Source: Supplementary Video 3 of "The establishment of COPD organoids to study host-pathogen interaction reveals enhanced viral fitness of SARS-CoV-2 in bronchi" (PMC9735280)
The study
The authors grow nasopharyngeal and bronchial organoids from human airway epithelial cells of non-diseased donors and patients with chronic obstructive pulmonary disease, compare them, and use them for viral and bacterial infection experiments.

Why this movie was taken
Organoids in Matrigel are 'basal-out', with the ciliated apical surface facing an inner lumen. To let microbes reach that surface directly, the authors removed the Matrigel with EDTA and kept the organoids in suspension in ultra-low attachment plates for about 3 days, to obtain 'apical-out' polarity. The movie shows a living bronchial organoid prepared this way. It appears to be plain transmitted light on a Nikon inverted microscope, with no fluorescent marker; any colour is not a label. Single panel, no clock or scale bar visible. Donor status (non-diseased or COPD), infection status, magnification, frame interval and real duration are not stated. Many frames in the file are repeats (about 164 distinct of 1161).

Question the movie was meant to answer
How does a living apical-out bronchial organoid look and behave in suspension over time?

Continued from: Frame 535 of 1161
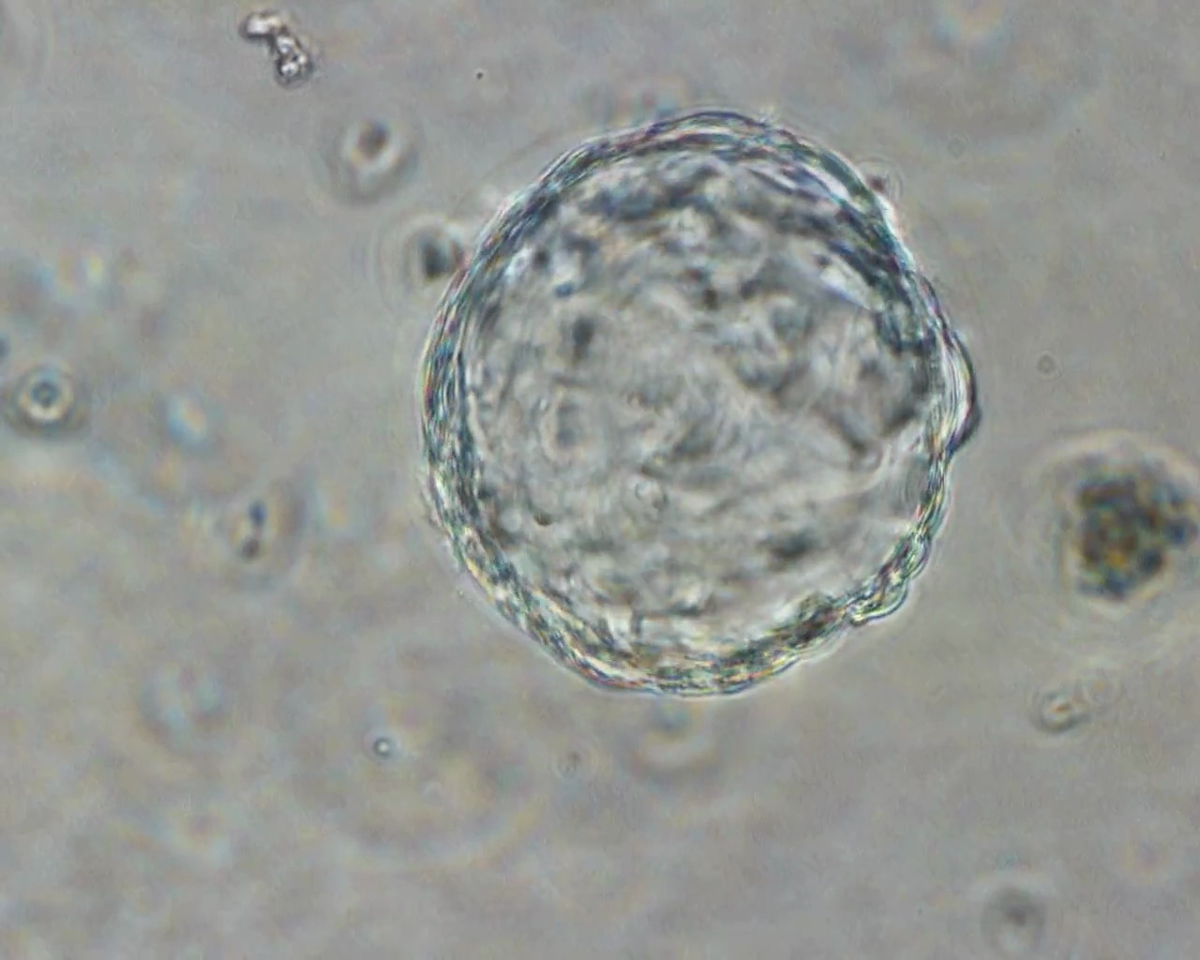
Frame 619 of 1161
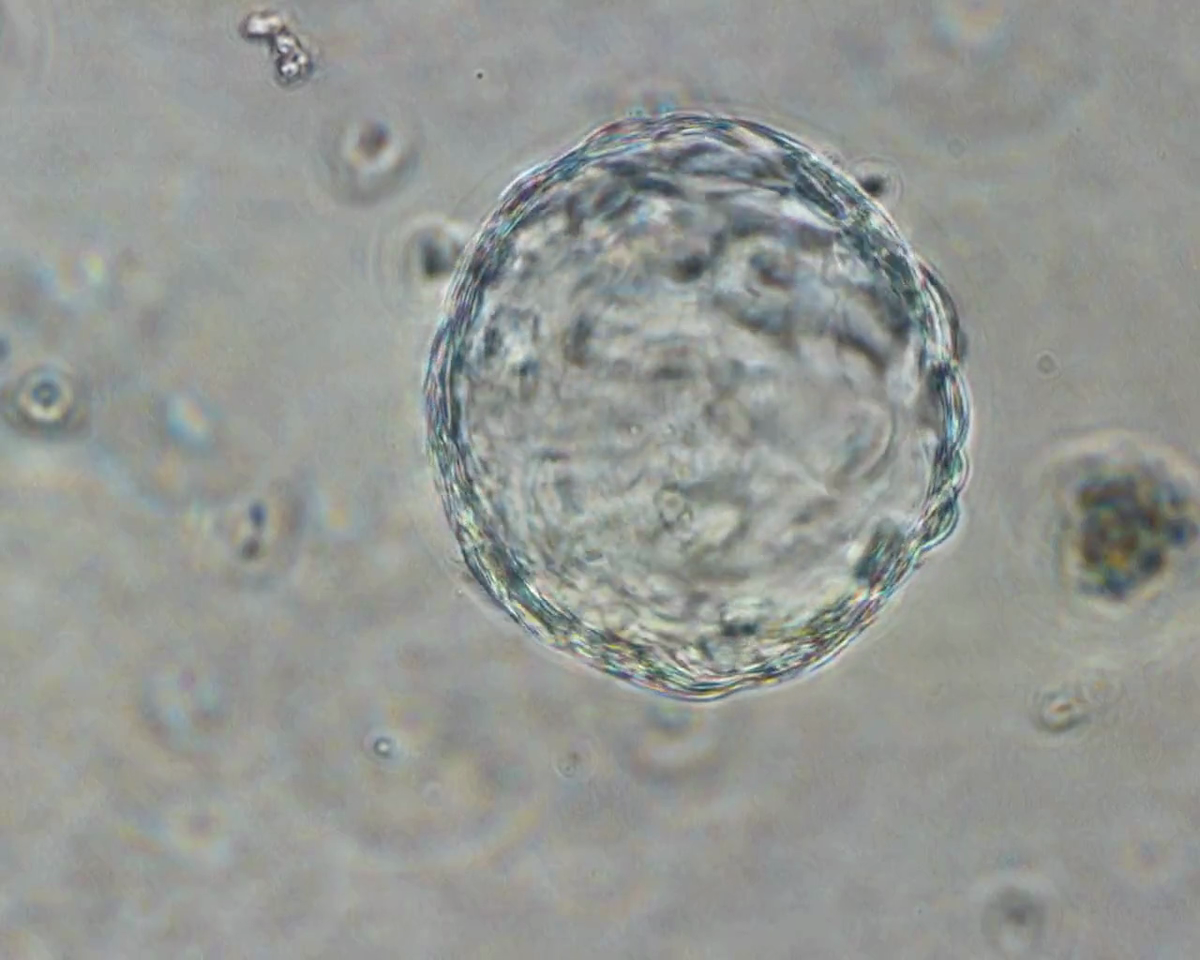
The epithelium is still being spun as a single body, another 19 degrees or so in the same direction and at the same rate per frame. At this scale viscosity swamps inertia, so the turn would stop almost at once if the drive did; steady speed therefore means that force is being generated continuously, as fits ATP-powered outward cilia. The flank lobe, lower dome and small ringed bodies nearer the rotation centre all sweep nearly equal angles, so the bodies are probably attached to the wall and there is little shear between cells.

The flank lobe sinks gradually into a low crescent as it travels, more likely turning out of profile than retracting. A smooth curved edge emerges inside the same flank, perhaps a fold or swollen cell coming into focus; which one is unclear. Dark patches under the upper wall strengthen and then disperse, again fitting a tilted axis.

The fixed interior spot and neighbouring bodies do not join the turn. Beating remains unresolved, so apical-out polarity is still inferred.

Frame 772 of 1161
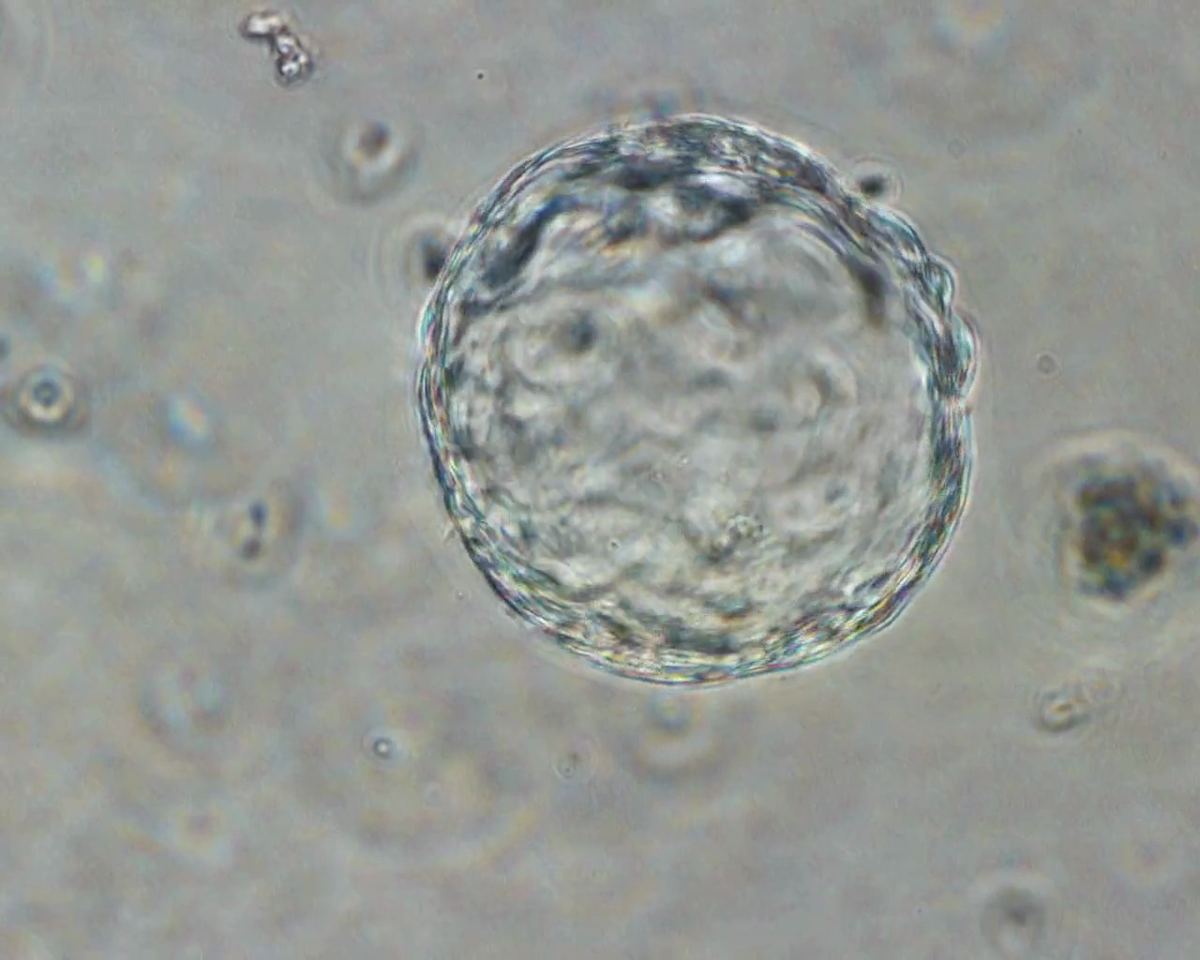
The epithelium is still being driven steadily, turning about 35 degrees the same way over a longer interval, so its rate per frame is unchanged and it has now covered nearly half a turn. The scalloped domes climb the flank in order. The small granular bodies over the opposite half sweep about 30 degrees while also moving outward from the centre, as material fixed to a curved wall would on a tilted axis.

The outline becomes slightly wider and shorter without obvious growth. A somewhat oval shell turning explains this better than contraction, and gives no sign that fluid transport is swelling or draining the lumen.

The smooth curved edge I noted inside the flank travels upward and darkens into a streak along the inner wall, following an older crease, so a fold in the wall now seems likelier than a swollen cell. Dark, lumpy material gathers under the upper wall, probably thicker or folded epithelium turning into view.

The neighbouring bodies remain still and beating is unresolved, so outward cilia are still an inference.

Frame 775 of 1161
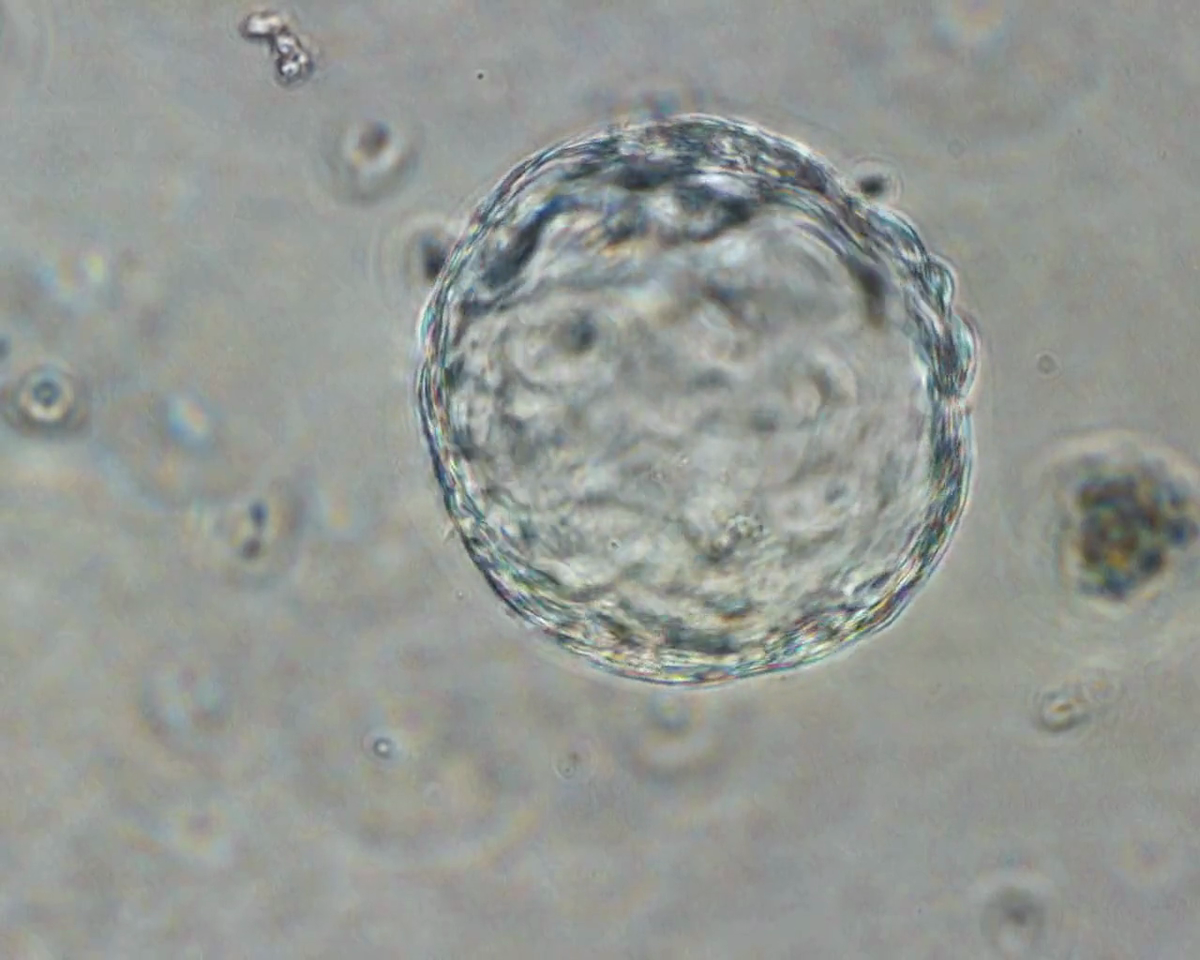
The epithelium shows no detectable change over these three frames: the flank domes, the dark inner-wall streak, the granular bodies over the opposite half and the fine fringes on the outer contour all hold their positions. This should not be read as the drive stopping. At the average rate so far the shell would turn less than one degree in this interval, and the file repeats many frames, so this is probably the same moment shown again.

For the same reason, the still fringes say nothing about whether they are cilia. Beating cilia would look frozen in a repeated image, and the surrounding bodies, also unchanged, cannot test for flow here. The steady pace I described earlier is therefore an average over longer stretches, and brief pauses or speed changes could be hidden between distinct images. Outward cilia remain the favoured but unproven motor.

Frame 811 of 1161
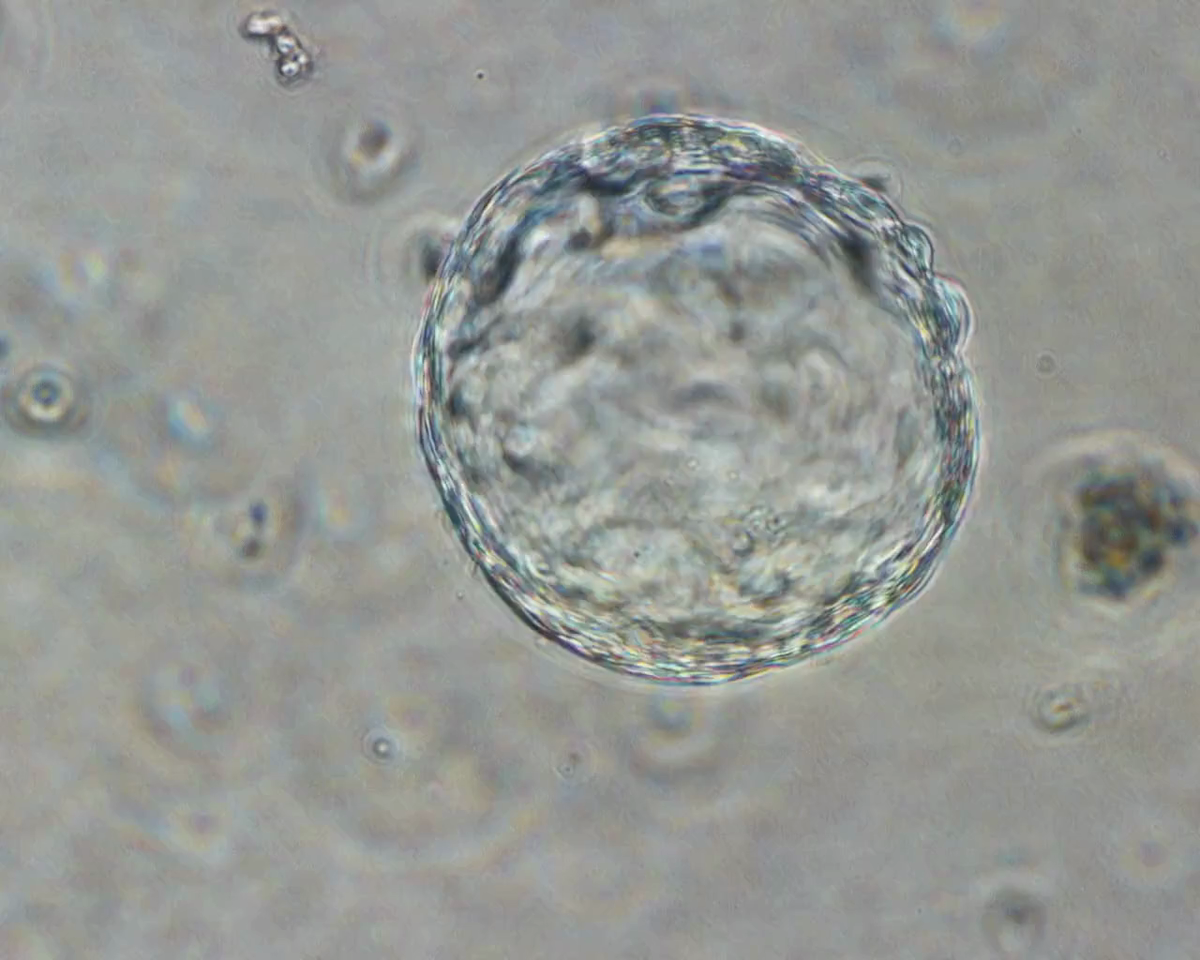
The epithelium is still being driven at its usual pace, which supports reading the earlier stillness as repeated images rather than a stalled motor. The flank domes, the inner-wall streaks on both sides and the small granular bodies all sweep about 7 to 9 degrees in the same direction, matching the earlier average per frame, so cell-cell junctions still hold the shell together under a steady torque.

Under the upper wall, the dark lumpy material resolves into a sharply edged oval with dark borders. It is probably a fold or pocket in the wall coming into focus, although a rounded cell or cyst-like space would also fit; nothing shows it forming anew.

The turning wall now partly overlaps a small dark body beside it without displacing it. That body therefore probably lies at another depth, making it a poor tracer for ciliary flow. No beating is resolved, so outward cilia remain inferred.

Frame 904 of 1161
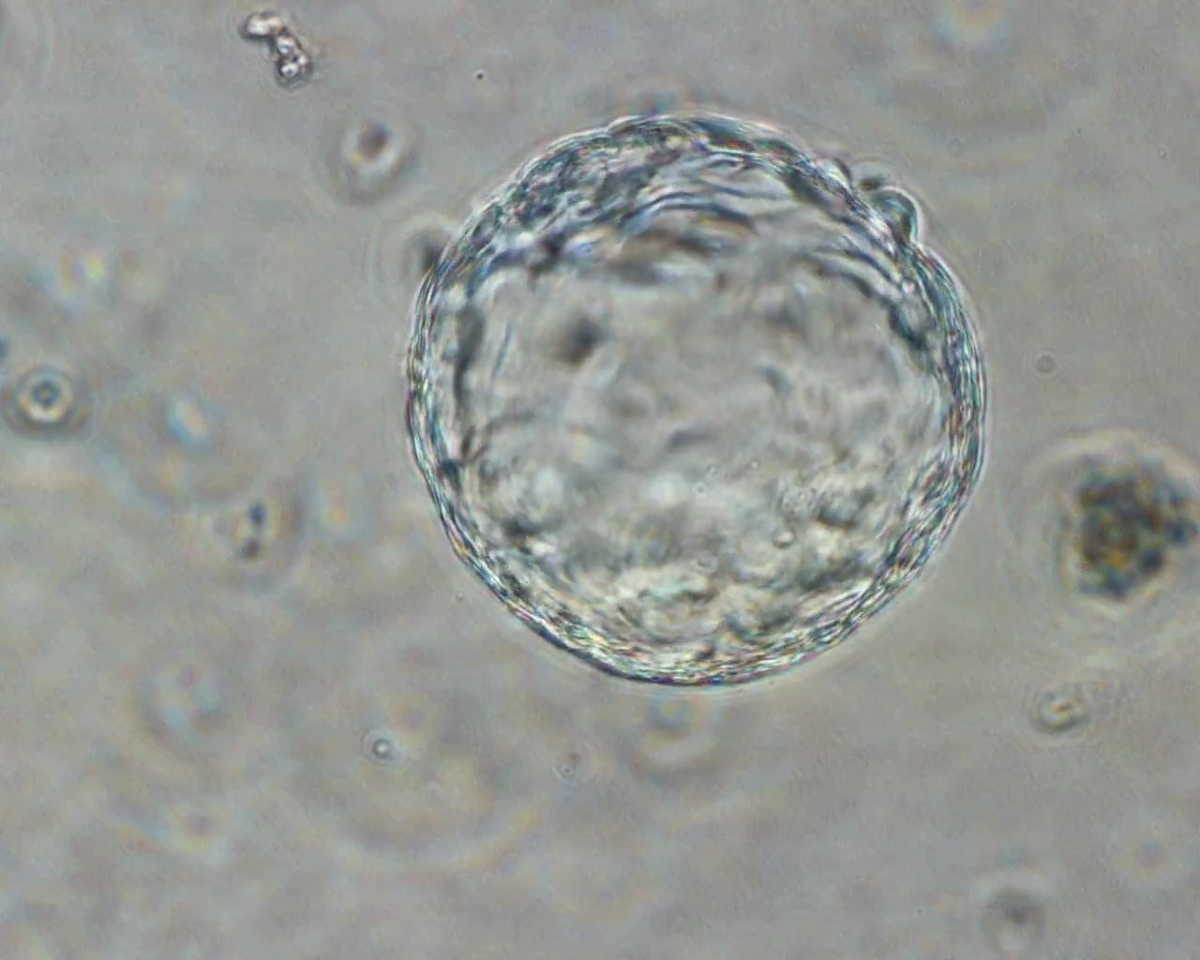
The epithelium is still being driven as one shell, turning roughly another 21 to 23 degrees in the same direction at its usual average pace. The flank domes, the granular bodies and the small particles nearer the centre move round together, so the tissue shows no obvious shear, and the drive holds steady past half a turn.

The sharply edged oval under the upper wall loses its outline early in this interval and gives way to layered, curved streaks. A fold passing through focus now seems likelier than a rounded cell or cyst, although either could also have left the focal plane.

The two flank domes part company in profile. The smaller, leading one passes the small dark body beside the wall and sinks to a low bump, while the larger one behind it stands out more cleanly with a dark crescent at its base, probably a protruding cell or a wall fold reaching full profile. Neither displaces the dark body, again suggesting different depths. The shell also looks slightly wider, but its height hardly changes, so an oval form turning explains this better than swelling. Ciliary beating remains unresolved.

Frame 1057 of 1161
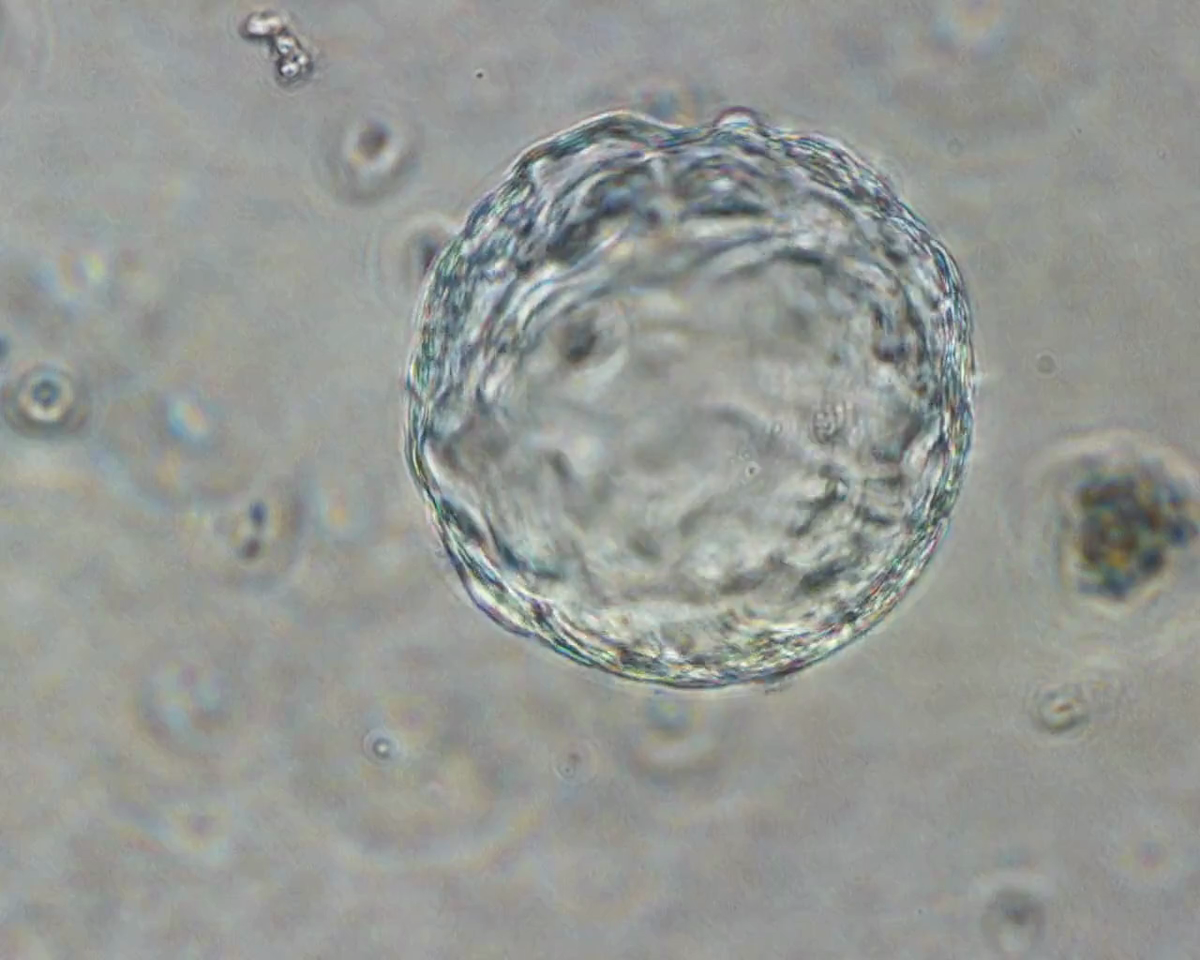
The epithelium is still being driven round at its usual pace, turning another 33 to 35 degrees in the same direction with no visible stall, and is now close to two thirds of a turn. The larger dome, the granular bodies and the paired particles nearer the centre sweep similar angles, so cell-cell junctions still hold the shell together.

The larger dome shrinks to a small cap as it crosses the top, probably leaving profile. A notch and broad lobe appear just ahead of it, folds spread beneath the upper wall, and a kink moves down the opposite flank. Such folds suggest more wall than a taut sphere needs, so lumen pressure is probably modest. In airway epithelium, sodium absorption moves water from apical to basal; apical-out, that would inflate the lumen, but overall size barely changes, so no net filling shows.

A fine streak now projects from one flank, perhaps a ciliary tuft or mucus strand. Surrounding bodies stay still and no beating is resolved, so outward cilia remain inferred.

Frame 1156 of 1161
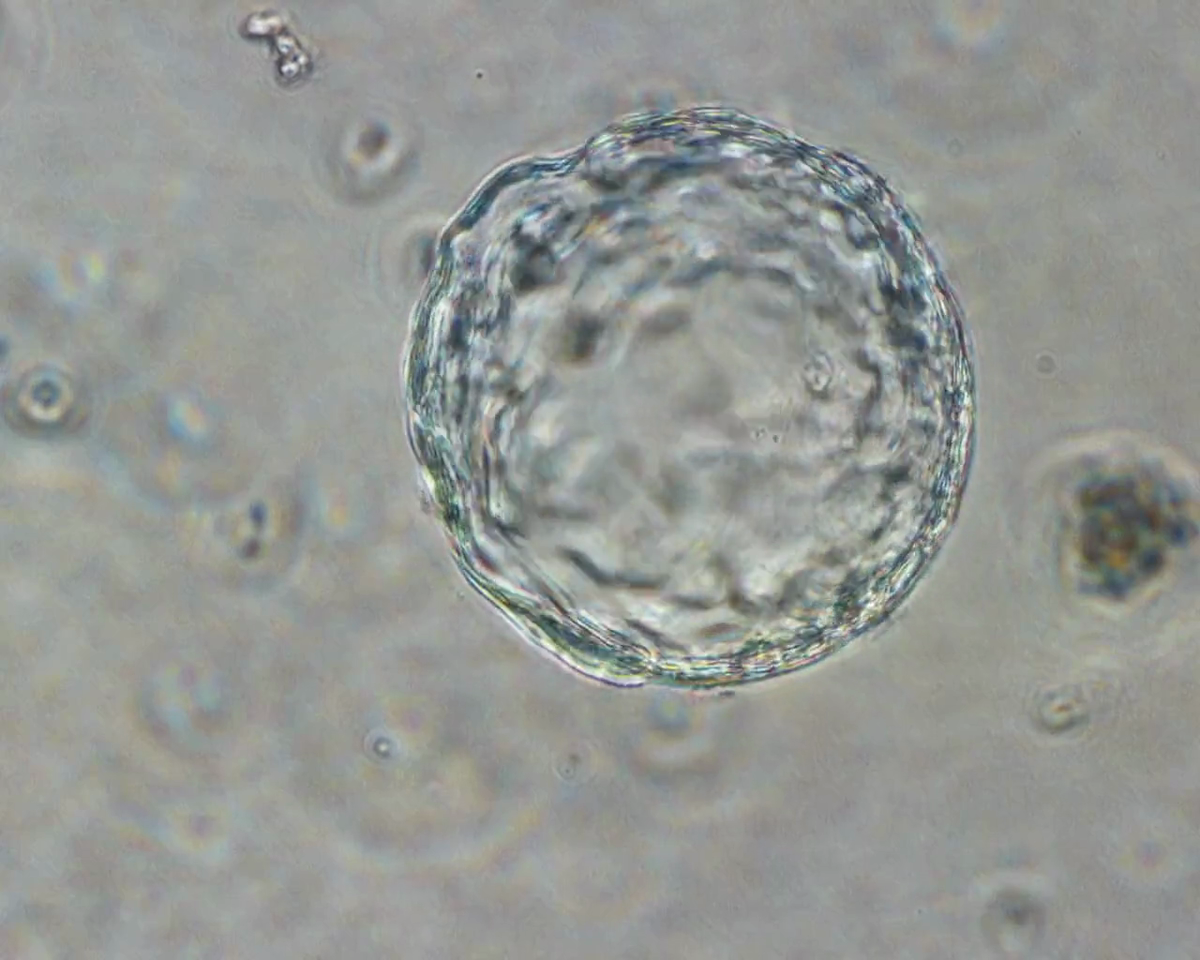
The epithelium is still being driven as one shell, turning another 20 to 21 degrees in the same direction at its usual average pace. That brings the total to roughly 260 degrees without a visible reversal. The notch beside the broad lobe, the kink in the opposite wall, the granular body and the paired particles all sweep similar angles, so the junctions still hold the cells together. The cap left by the larger dome disappears as it crosses the top while the notch persists, again fitting wall leaving profile.

The dark interior spot keeps its place as the wall passes. Viscous fluid sealed inside a spinning shell would be carried round too, so the spot most likely lies outside.

The fine flank streak is carried up with the wall, so it is attached, and for much of this interval it changes between a broad flare, thin hairs and short bristles from image to image before fading. A tuft of outward cilia caught at different beat phases would look like this, although a waving mucus strand or a change of focus could too. Overall, the movie shows a closed, folded epithelium spinning with little drift and no clear swelling. This favours outward-beating cilia and apical-out polarity, but without a resolved beat cycle or a clock it cannot prove them or exclude collective crawling.

